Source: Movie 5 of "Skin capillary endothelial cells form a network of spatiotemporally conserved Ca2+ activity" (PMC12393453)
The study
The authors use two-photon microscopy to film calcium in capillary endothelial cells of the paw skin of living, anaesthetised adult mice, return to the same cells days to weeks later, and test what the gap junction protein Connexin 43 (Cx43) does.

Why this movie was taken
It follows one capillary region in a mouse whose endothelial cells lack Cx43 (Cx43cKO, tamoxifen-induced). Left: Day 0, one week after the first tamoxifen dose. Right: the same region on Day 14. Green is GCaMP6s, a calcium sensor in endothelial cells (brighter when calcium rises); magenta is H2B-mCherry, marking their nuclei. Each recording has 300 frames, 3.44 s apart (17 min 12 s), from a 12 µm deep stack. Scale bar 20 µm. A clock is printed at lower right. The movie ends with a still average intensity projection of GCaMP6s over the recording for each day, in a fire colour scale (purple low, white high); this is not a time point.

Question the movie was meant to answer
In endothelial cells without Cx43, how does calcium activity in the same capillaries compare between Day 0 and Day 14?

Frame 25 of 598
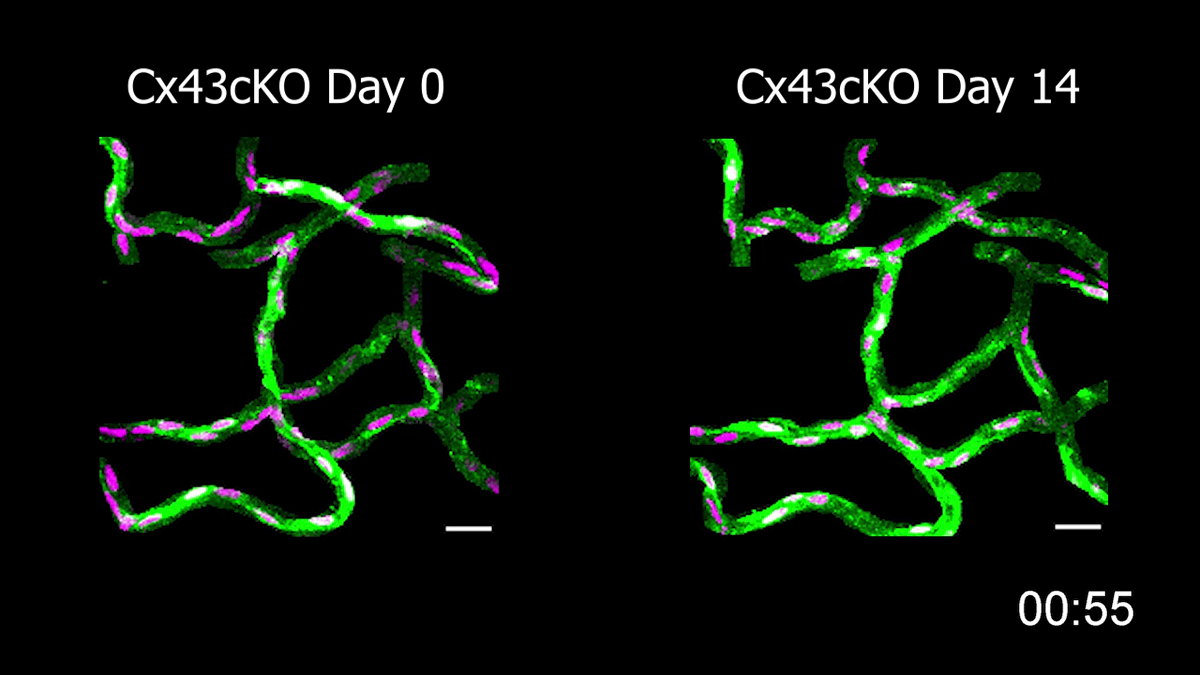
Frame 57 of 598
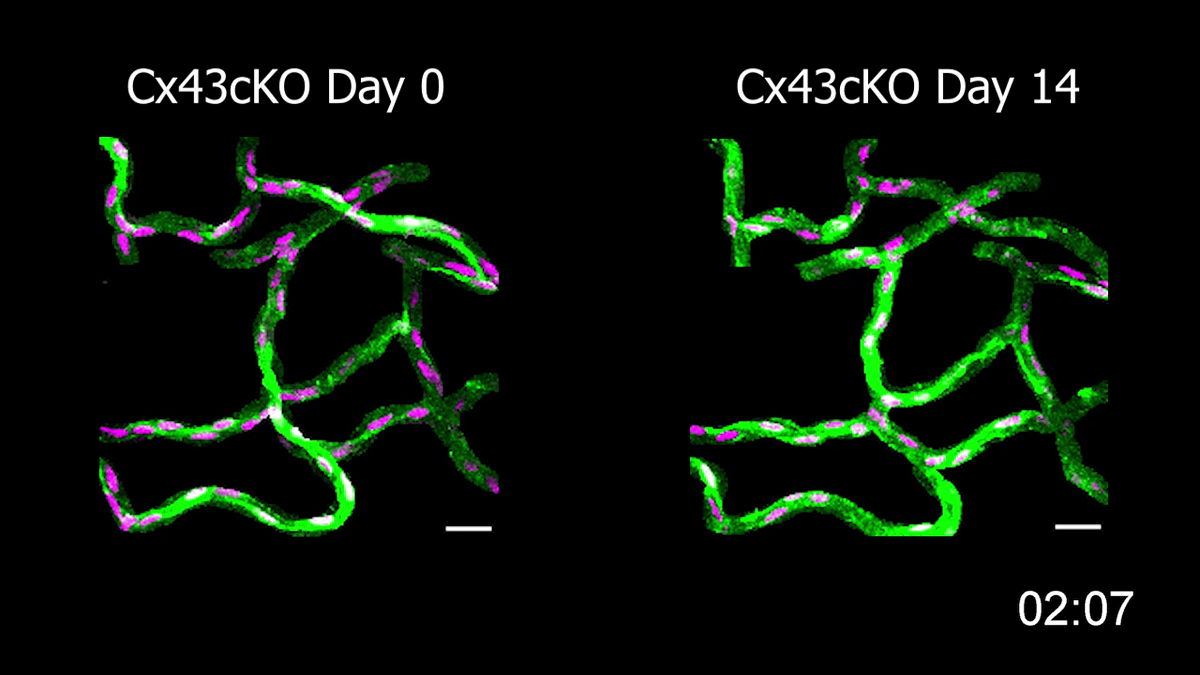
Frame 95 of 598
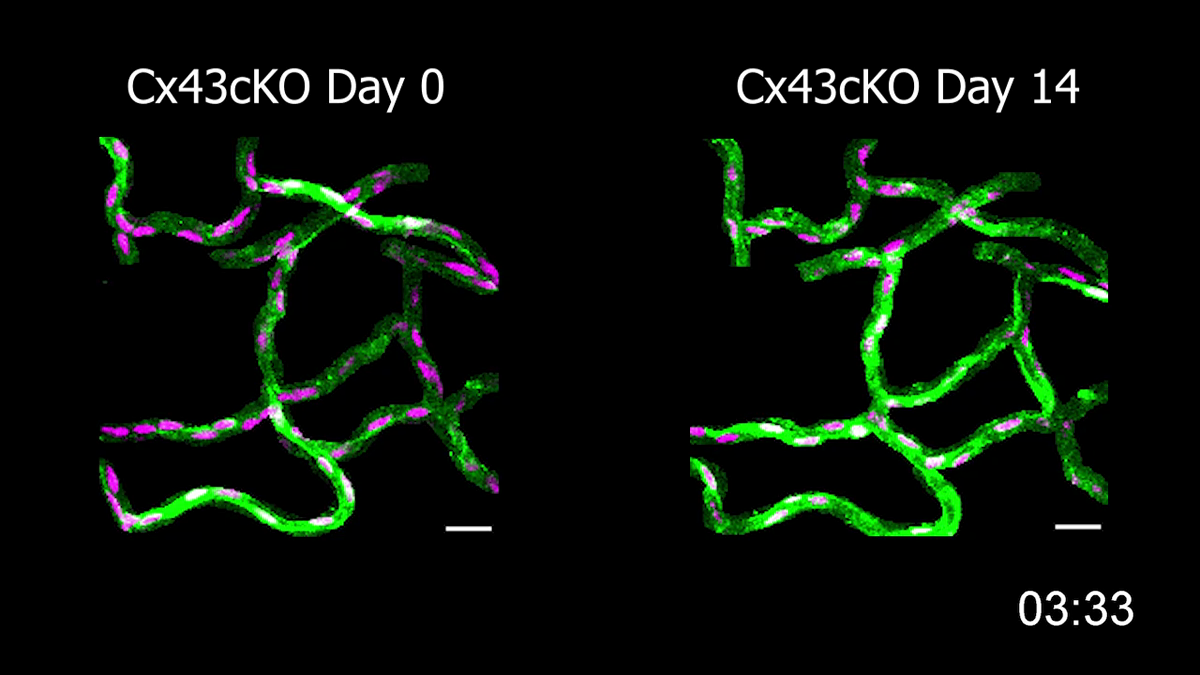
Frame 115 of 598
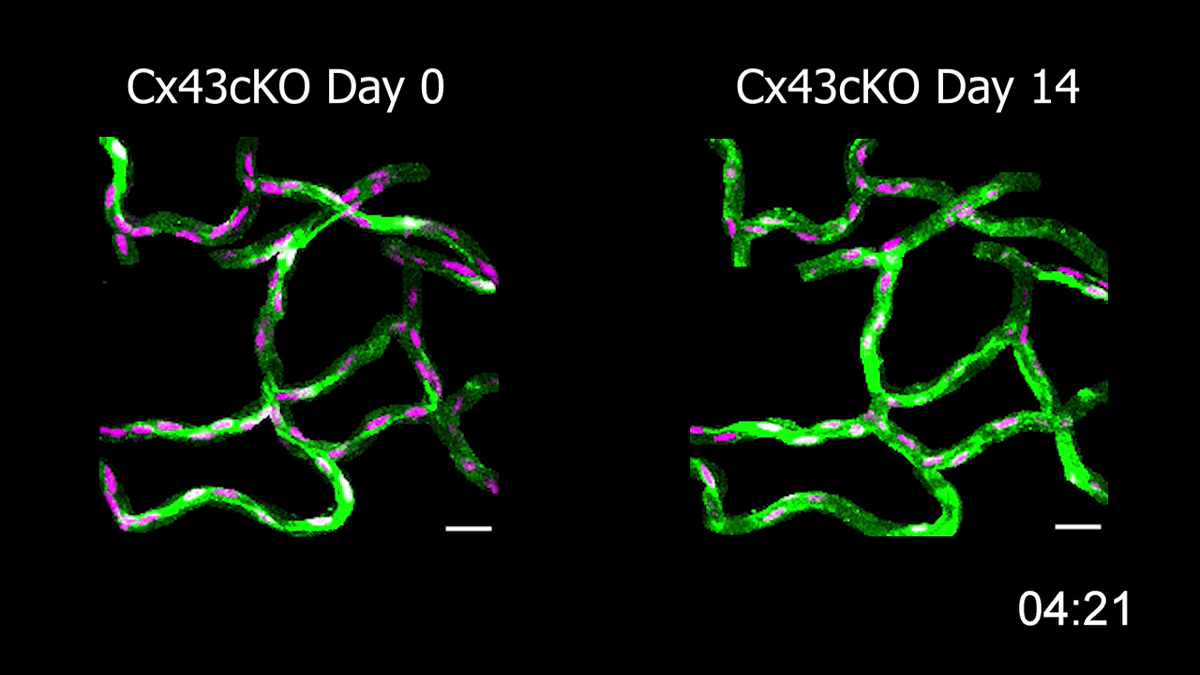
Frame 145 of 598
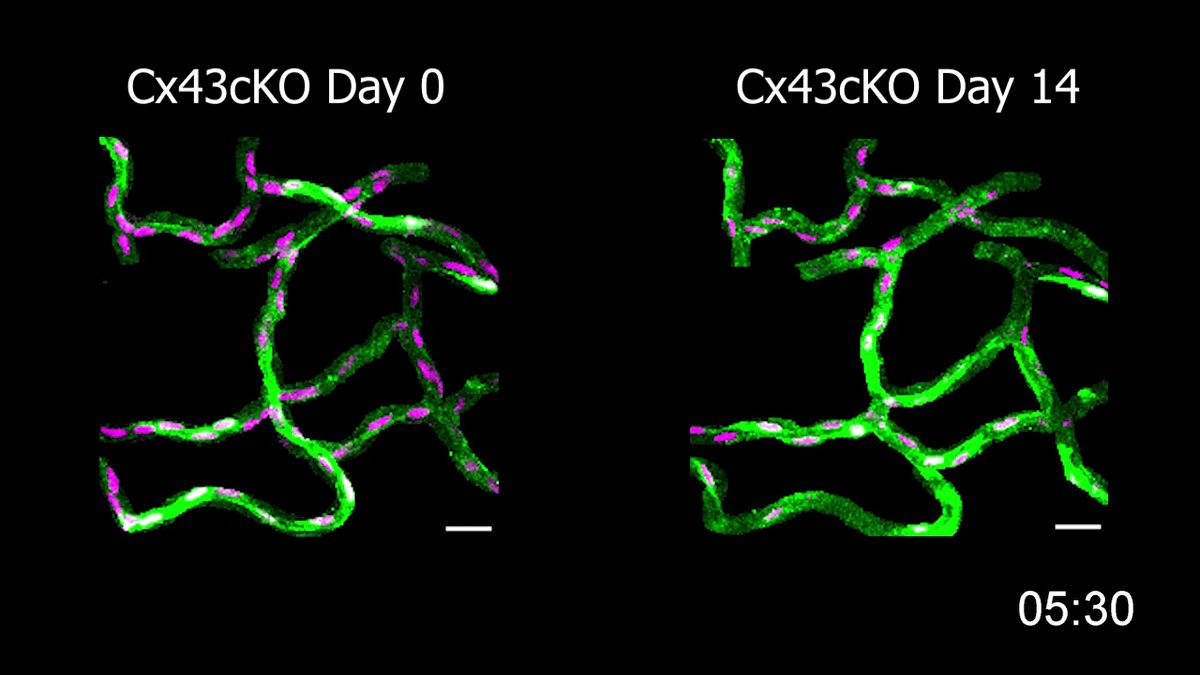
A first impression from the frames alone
Calcium recruits the central vessel from either end, but the upper half clears first each time. Seen: the lower half rises first and the upper half follows in two episodes (00:10-00:55, frames 16 and 25; 12:19-12:36, frames 327 and 332). In a third the order reverses: the upper half is high at 15:39 (frame 411) and the stretch down to the central junction is high by 16:13 (frame 426). Recovery does not reverse. The upper half fades while the lower half stays raised around 02:07, after 13:18 and by 16:30. Established: a factor carried only by blood flow should keep one direction unless flow reverses. Inference: onset may depend on which cell fires first, while duration is a fixed property of each cell (calcium entry, pumping, IP3 breakdown). The notes describe these episodes separately but do not compare their order.

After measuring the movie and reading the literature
Capillary "clearing order" not distinguishable from chance
In one skin capillary of a mouse lacking Cx43, neighbouring stretches light up in overlapping calcium episodes, but the apparent rule that the upper stretch always goes dark first rests on only 2 to 5 overlaps, changes with the threshold, and is not clearly more than expected when the lower stretch simply stays lit longer.

First, what cannot be tested: flow direction was not filmed, cell borders are not visible, and the display is clipped. The order claim rests on 2 to 5 overlapping episodes in one vessel.

The reader saw calcium enter the central capillary from either end, with the upper half always clearing first, and inferred that each cell has its own fixed duration.

The episodes are real. With repeated video frames removed, the vessel resolves into at least four calcium units. First, the lower unit rises 38 s before the upper and outlasts it by 79 s. Near 12:20 it leads by 14 s. Near 15:12 the upper is fully on while the lower flickers, and the lower is still high when recording stops. Drift is small and nuclear mCherry does not follow the upper calcium.

The rule is weaker. Upper clears first in 3/3 or 4/4 overlaps at two thresholds but 4/5 or 2/3 at a third. Near 12:20 the order depends on threshold, and frames 339-345 show the lower stretch dim below a bright one. The third-episode reversal ignores a lower event just before. Each unit also fires without the other.

Chance gives much of this. Sliding the lower trace in time, upper clears first in about 70% of overlaps; shuffling event lengths matches the observed count in 9.5%, 40% and 68% of trials, by threshold. Across neighbouring nuclei, clearing order is within 1.5 SD of chance in 9 of 9 scored panels from four movies and this one minus the panel with no scorable pairs.

One measurement goes against me: lower activity is more related to earlier than to later upper activity (p = 0.043, uncorrected). This fits "lower finishes last", so a weak order in this vessel is not excluded. Upper-lower coupling itself is borderline (p = 0.015 by shifts, 0.061 by phase randomisation).

Event length is partly cell-specific, in controls too, but three quarters of its variation on Day 0 is within cells. It is not fixed.

The paper shows control neighbours with overlapping bars of unequal start and length (Figs 1D, S3B). Fig. 2H-I appears to map this very field by average signal, colouring several central-vessel nuclei persistent on both days, but gives no time order. In controls it finds no link between events and local flow.

Verdict: overlap and unequal lengths are seen; their cause is untested. The rule is most likely a small-sample impression.

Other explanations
1. Duration is a fixed property of each cell (the reader's reading), about 8%. For: on Day 0 event length differs between nuclei more than chance (25% of variance against 11% permuted, p < 0.005); above chance in 5 of 6 panels tested, controls included. Against: 75% of the variance is within cells; upper runs last about 4, 9, 14, 20 frames and lower 7 to 48; clipping and thresholds can create cell differences; the paper finds duration behaviour not retained over days in controls. A cell-specific bias is compatible with the data, a fixed length is not.
2. A real but weak local order (lower follows and outlasts upper), about 10%. For: asymmetry p = 0.043. Against: one vessel, 2-5 overlaps, not general, not significant for mid.
3. Travelling wave entering from either end, about 5%. For: neighbour correlation, lags of 4-11 frames. Against: solo events; mid and upper start in the same frame at i=219 and 265; no sharp lag peak.
4. Flow-borne signal, about 1%: flow direction was not recorded, so it is untested. Variable order does not exclude it, since cells may differ in sensitivity.
5. Drift, focus or display artefact as the source of the episodes, about 1%.

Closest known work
Nearest is the source itself, PMC12393453 (opened, in part): overlapping neighbour events with unequal start and length (Figs 1D, S3B). Left over beyond it: a kymograph and an order test for one Cx43cKO vessel, with a null result; nothing positive is new.
PMC3531288 (opened, passages): chains of cultured human endothelial cells; a poke sends pulses both ways with lag growing with distance. Same: either direction is possible. Differs: evoked, in vitro, true waves.
PMC12243451 (opened, passages): caged IP3 in intact arteries gives cell-to-cell waves that persist under the gap junction blocker Gap27. Same: spread without gap junctions is possible. Differs: evoked, artery, 73 µm/s.
Abstracts only, not opened: PMC7935492 (brain capillary TRPA1, short-range intercellular signals), PMC4836367 (specialised detector cells in arteries), PMC4720519 (zebrafish endothelial oscillations).

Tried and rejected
Field-wide order test, Day 0: clearing-order consistency 0.731, null 0.697 ± 0.025 (+1.4 SD, in the rule's direction but not convincing); onset 0.687, null 0.699 ± 0.018. Other panels, clearing: Day 14 0.897 / 0.876; Movie 4 control 0.656 / 0.743, Cx43cKO 0.690 / 0.658; Movie 3 0.696 / 0.719 and 0.630 / 0.695; Cx43cKO pre-DMSO 0.738 / 0.729, pre-nifedipine 0.756 / 0.730; control pre-DMSO 0.750 / 0.689.
The order test detects a planted fixed order (1.00 against null 0.84), but those synthetic pairs are idealised; its power for a weak order is unknown.
Tests needed but impossible here: red-cell flow direction (not filmed), unclipped raw stacks, membrane-defined cells.
Also: repeats removed; drift and focus; first NMF failed on a library argument and was rerun; nuclear segmentation merges touching nuclei, and some panels gave few pairs (7 and 4).

